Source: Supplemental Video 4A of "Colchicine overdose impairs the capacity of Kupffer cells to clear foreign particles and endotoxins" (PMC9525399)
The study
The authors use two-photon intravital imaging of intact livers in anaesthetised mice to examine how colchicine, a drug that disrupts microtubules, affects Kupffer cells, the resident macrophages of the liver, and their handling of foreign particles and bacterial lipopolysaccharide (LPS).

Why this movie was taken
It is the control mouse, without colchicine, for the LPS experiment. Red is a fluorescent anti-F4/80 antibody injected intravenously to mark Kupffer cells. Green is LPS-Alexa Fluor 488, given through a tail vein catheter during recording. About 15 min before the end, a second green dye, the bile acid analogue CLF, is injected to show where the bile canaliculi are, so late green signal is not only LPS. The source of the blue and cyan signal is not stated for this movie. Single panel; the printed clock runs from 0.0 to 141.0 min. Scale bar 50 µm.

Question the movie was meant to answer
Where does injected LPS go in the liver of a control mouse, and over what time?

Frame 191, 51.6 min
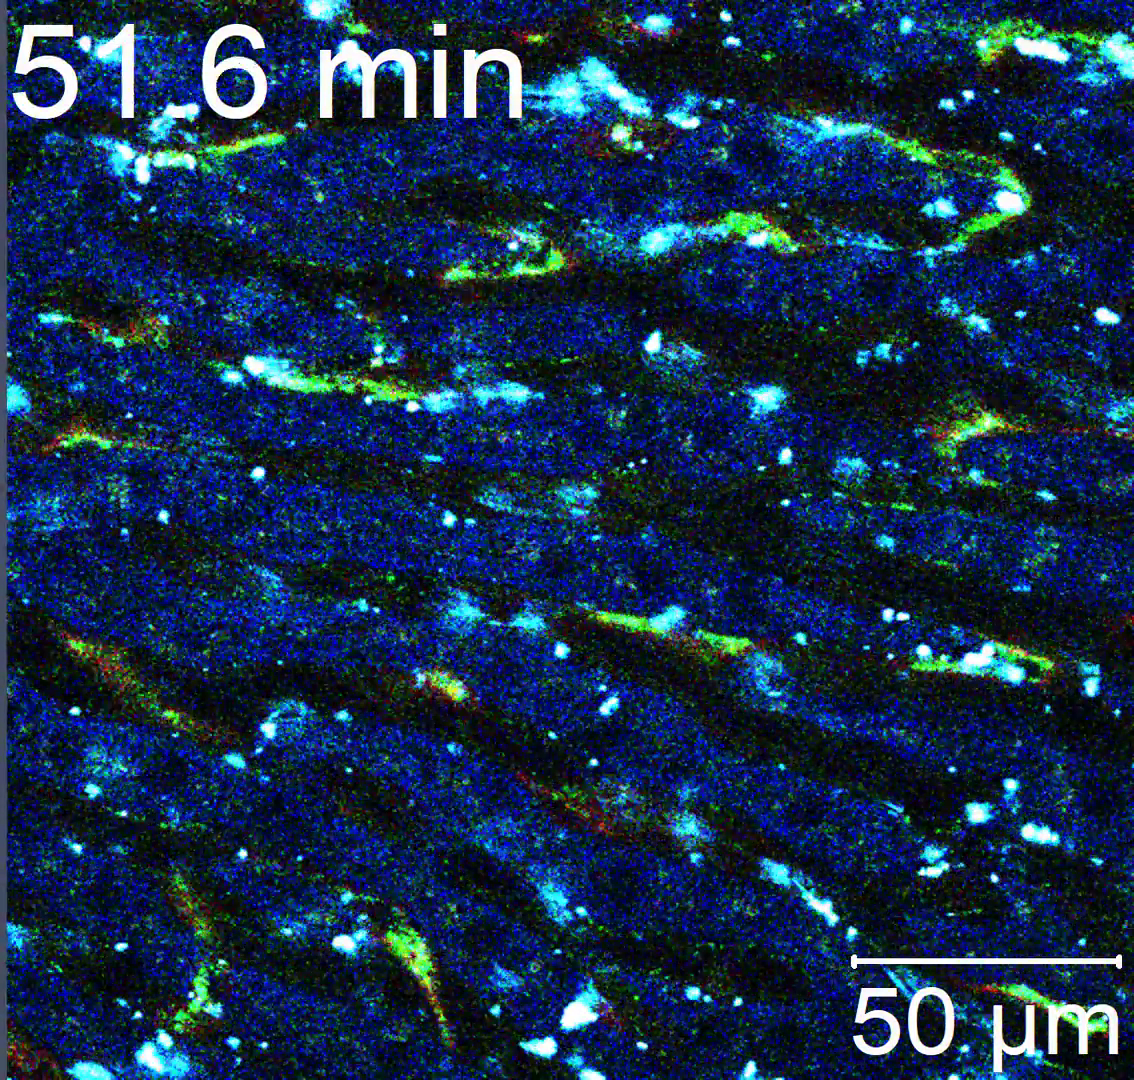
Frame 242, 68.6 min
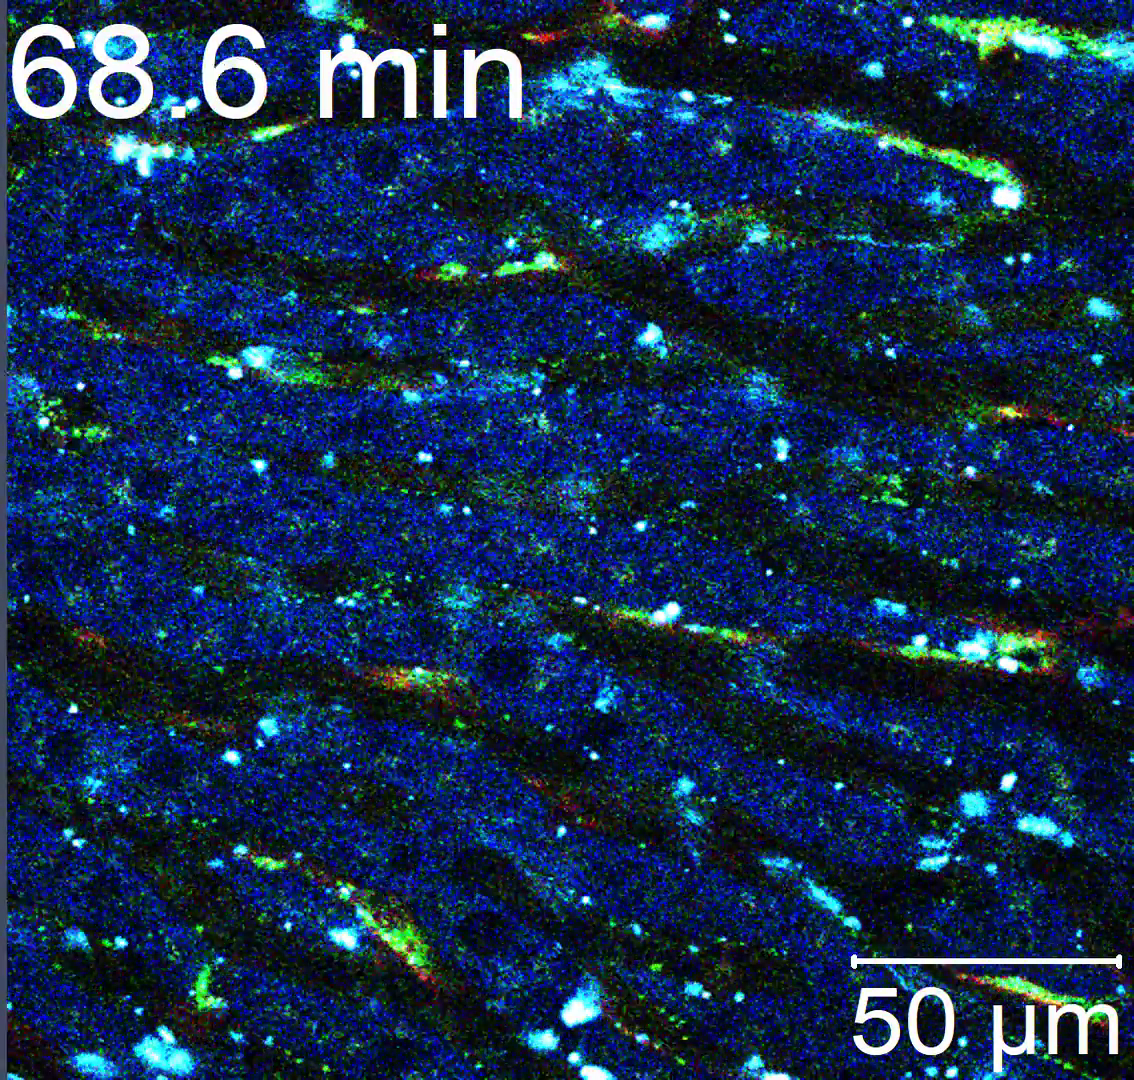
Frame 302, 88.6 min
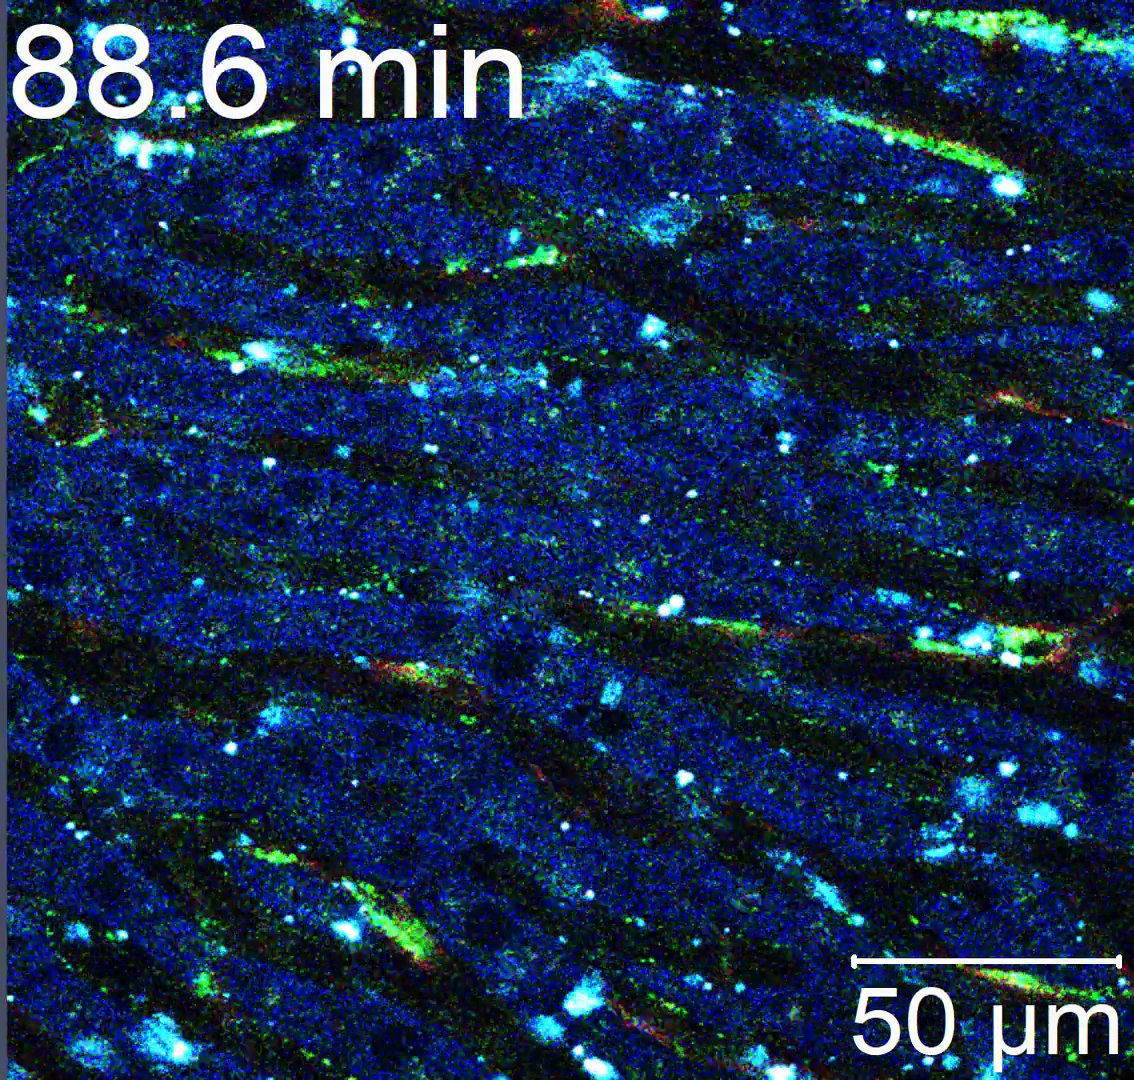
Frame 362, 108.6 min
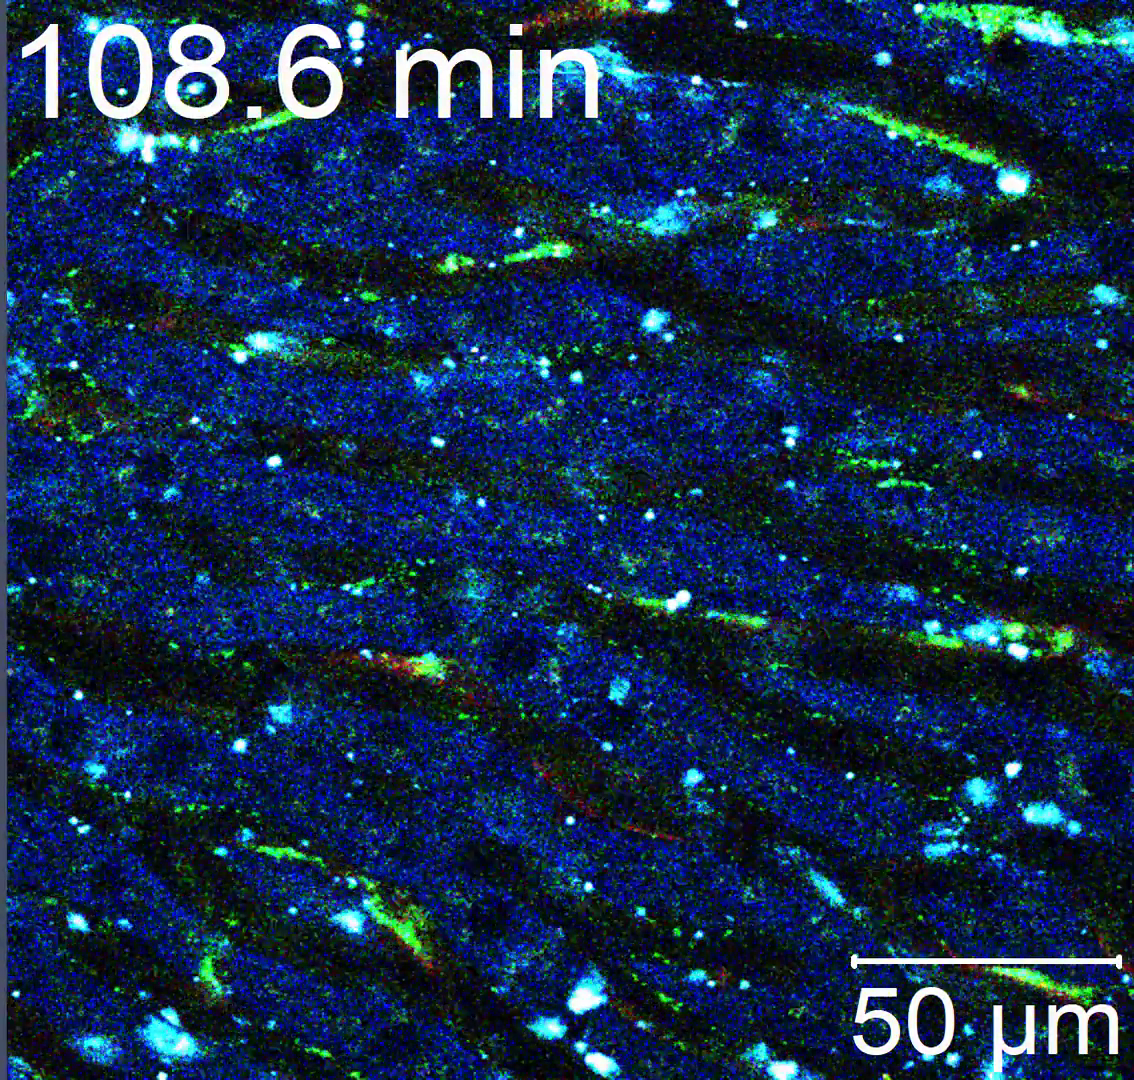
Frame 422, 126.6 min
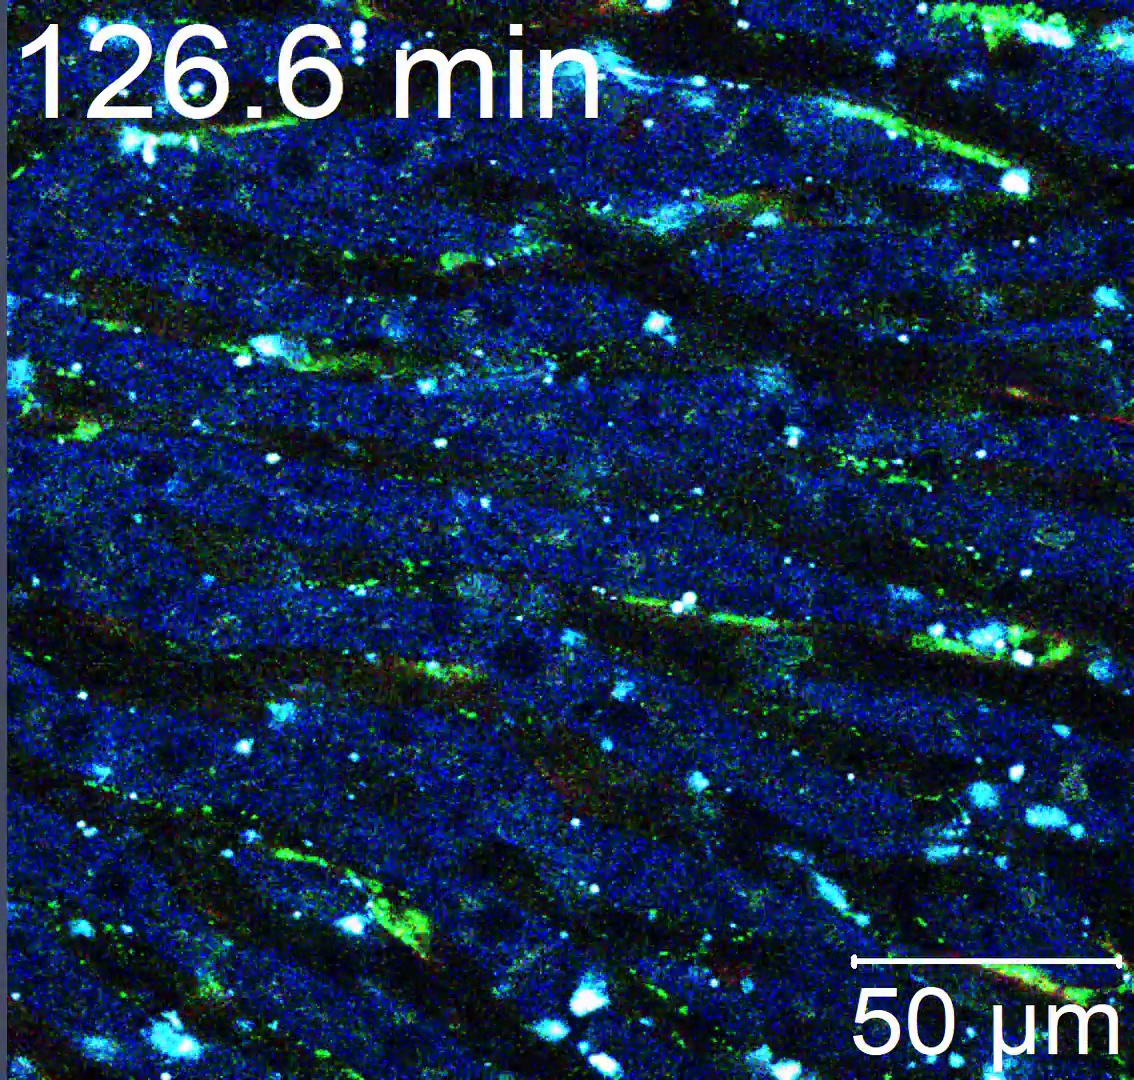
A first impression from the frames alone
A second, delayed LPS store forms as F4/80-poor beads long after Kupffer cells have filled. Seen: Kupffer cell label levels off by about 15-20 min and lumen signal by about 25 min. F4/80-poor LPS beads multiply only from about 43 min, go from about ten to 85-90 in the field by about 102 min, then stop. The right-of-centre site argues against focus alone: short dashes are there at 51-65 min, before the section change near 66-68 min, and a larger cluster occupies the same site to 126 min. Known: sinusoidal endothelium has high endocytic capacity. Inference: the beads could be endothelial endosomes that became countable only once concentrated, label handed on from Kupffer cells after processing, or fine Kupffer processes. The lag is the unexplained part, because direct uptake from plasma should have been fastest at the 4-6 min plasma peak.

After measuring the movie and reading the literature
LPS collects late as beads along vessel walls
In one control mouse, after the liver's macrophages had filled with injected bacterial LPS, small LPS beads without macrophage marker slowly built up along the walls of the liver's blood channels. The paper already reports this as slow endothelial uptake, without giving its timing.

No endothelial marker, z-stack or Kupffer depletion exists here, so which cell holds the late LPS beads, and how it got there, cannot be tested. What can be tested is whether they form late. In this one control mouse they do.

Injected LPS fills the sinusoids and then the Kupffer cells. Green puncta with no blue partner and outside F4/80-positive cells stay at a noise floor of about 8-28 per field until 37 min, reach about 50 by an hour and level off near 90-100 after about 100 min. Along sinusoid edges they rise from about 3 to 63 per 10,000 µm², while the parenchyma goes from 7 to 15. Bead counts put onset at 26 min (14-34), mean wall signal at 42 min (38-54). The rise is gradual, so '43 min' is when beads become obvious.

The imaging plane wanders, which was the main threat. In 16 of 24 tiles an early frame resembles the late section at least as well as the one-hour frames do. Those tiles hold 1 bead early, about 18 at one hour and 37 late, and all 16 rise. Only two tiles match tightly, so focus may still shape the curve. At the right-of-centre site dashes precede the section change and run into the later cluster without a jump.

Of 119 puncta, 76 lie within 3 µm inside a sinusoid edge, 34 lie outside sinusoids, and none of the excess is at canaliculi. Their red is mostly green bleed-through. Endothelial endosomes or lysosomes are the best reading, by position and by known endothelial trafficking over minutes to two hours.

Evidence on the route is mixed. Wall signal rises while lumen signal is flat, which favours a late supply over slow concentration, but its minimum falls in the most displaced section. Hand-over from Kupffer cells is not excluded: the colchicine mouse has about a third of the bead density. Yet its mean wall signal is close to control, and early beads are no closer to Kupffer cells than chance.

The paper already states that LPS is slowly enriched in sinusoidal endothelial cells and canaliculi in this movie. A blue-corrected test finds a weak canalicular excess before CLF, so I withdraw my earlier doubt about Fig. 7's 'Canaliculi' heading. Left as new are only the timing and beaded form. The finding is real, mostly reported, and of modest interest.

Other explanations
1. HAND-OVER FROM KUPFFER CELLS, about 10%; depletion test cannot be run. For: onset follows Kupffer filling; bead density in the colchicine mouse is about a third of control. Against: colchicine wall-minus-lumen green (3.0-3.8 after 45 min) is close to control (2.5-4.1), so total wall label is not clearly lower; beads at 45-72 min are not nearer Kupffer cells than random wall (p 0.43-0.98; one of 12 frames later gave 0.04). Label released into blood would escape this test.
2. SECTION CHANGE AS THE WHOLE CAUSE, about 8%. For: large z drift; F4/80-positive area falls from about 2,450 to 900 µm²; few tightly matched tiles. Against: 16 of 16 matched tiles rise; dashes precede the change at 66-68 min.
3. FINE KUPFFER PROCESSES OR FADED F4/80, about 10%. For: Kupffer red falls 67 to 53; bead red is slightly above predicted bleed (about 9.5-10 vs 8). Against: bright Kupffer cells remain red in the same frames.
4. STELLATE, HEPATOCYTE OR BILE POSITION, about 7%. For: 34 of 119 puncta outside sinusoids. Against: wall enrichment 2.0-2.5-fold and none at canaliculi.
5. AUTOFLUORESCENCE: unlikely; no blue partner, cyan counts flat.

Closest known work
PMC9525399 (source, opened): same movie and same slow endothelial reading; lacks kinetics and bead form.
PMC514717 (opened): nearest for mechanism; cultured pig liver endothelial cells move ligands from small vesicles at 10 min to lysosomes by 2 h; not LPS, not in vivo.
PMC7396565 (opened): review, LSECs a major contributor to LPS clearance; no bead time course.
PMC2410242 (opened): IgG complexes delayed on the way to lysosomes in liver endothelium; other cargo.
PMC4865154 (opened): Alexa488-LPS in cultured hepatocytes detectable from 30 min and rising for 6 h; other cell. It cites Kupffer release of modified LPS (Treon 1993, not opened).
PMC11271521 and PMC3182912 (abstracts only): Kupffer-first delivery of liposomal drug to hepatocytes; adenovirus about 90% in LSEC at 1 min.
PMC108636: could not be opened.
LEFT AS NEW: only the timing (onset about 25-45 min, plateau about 100 min) and beaded form in one mouse.

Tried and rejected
Section change alone (similarity matrix and 24-tile test); cyan spots (flat); canalicular position of beads (CLF map); red-positive beads (bleed calibration); clustering around Kupffer cells (permutation). Withdrawn: my own claim that Fig. 7's 'Canaliculi' heading is unsupported, because the blue-corrected test found a weak canalicular excess. Low-threshold wall count dropped (plasma speckle). Whole-field colchicine floor too noisy (about 25-50). Individual beads not tracked, because drift makes births and entries into focus inseparable.

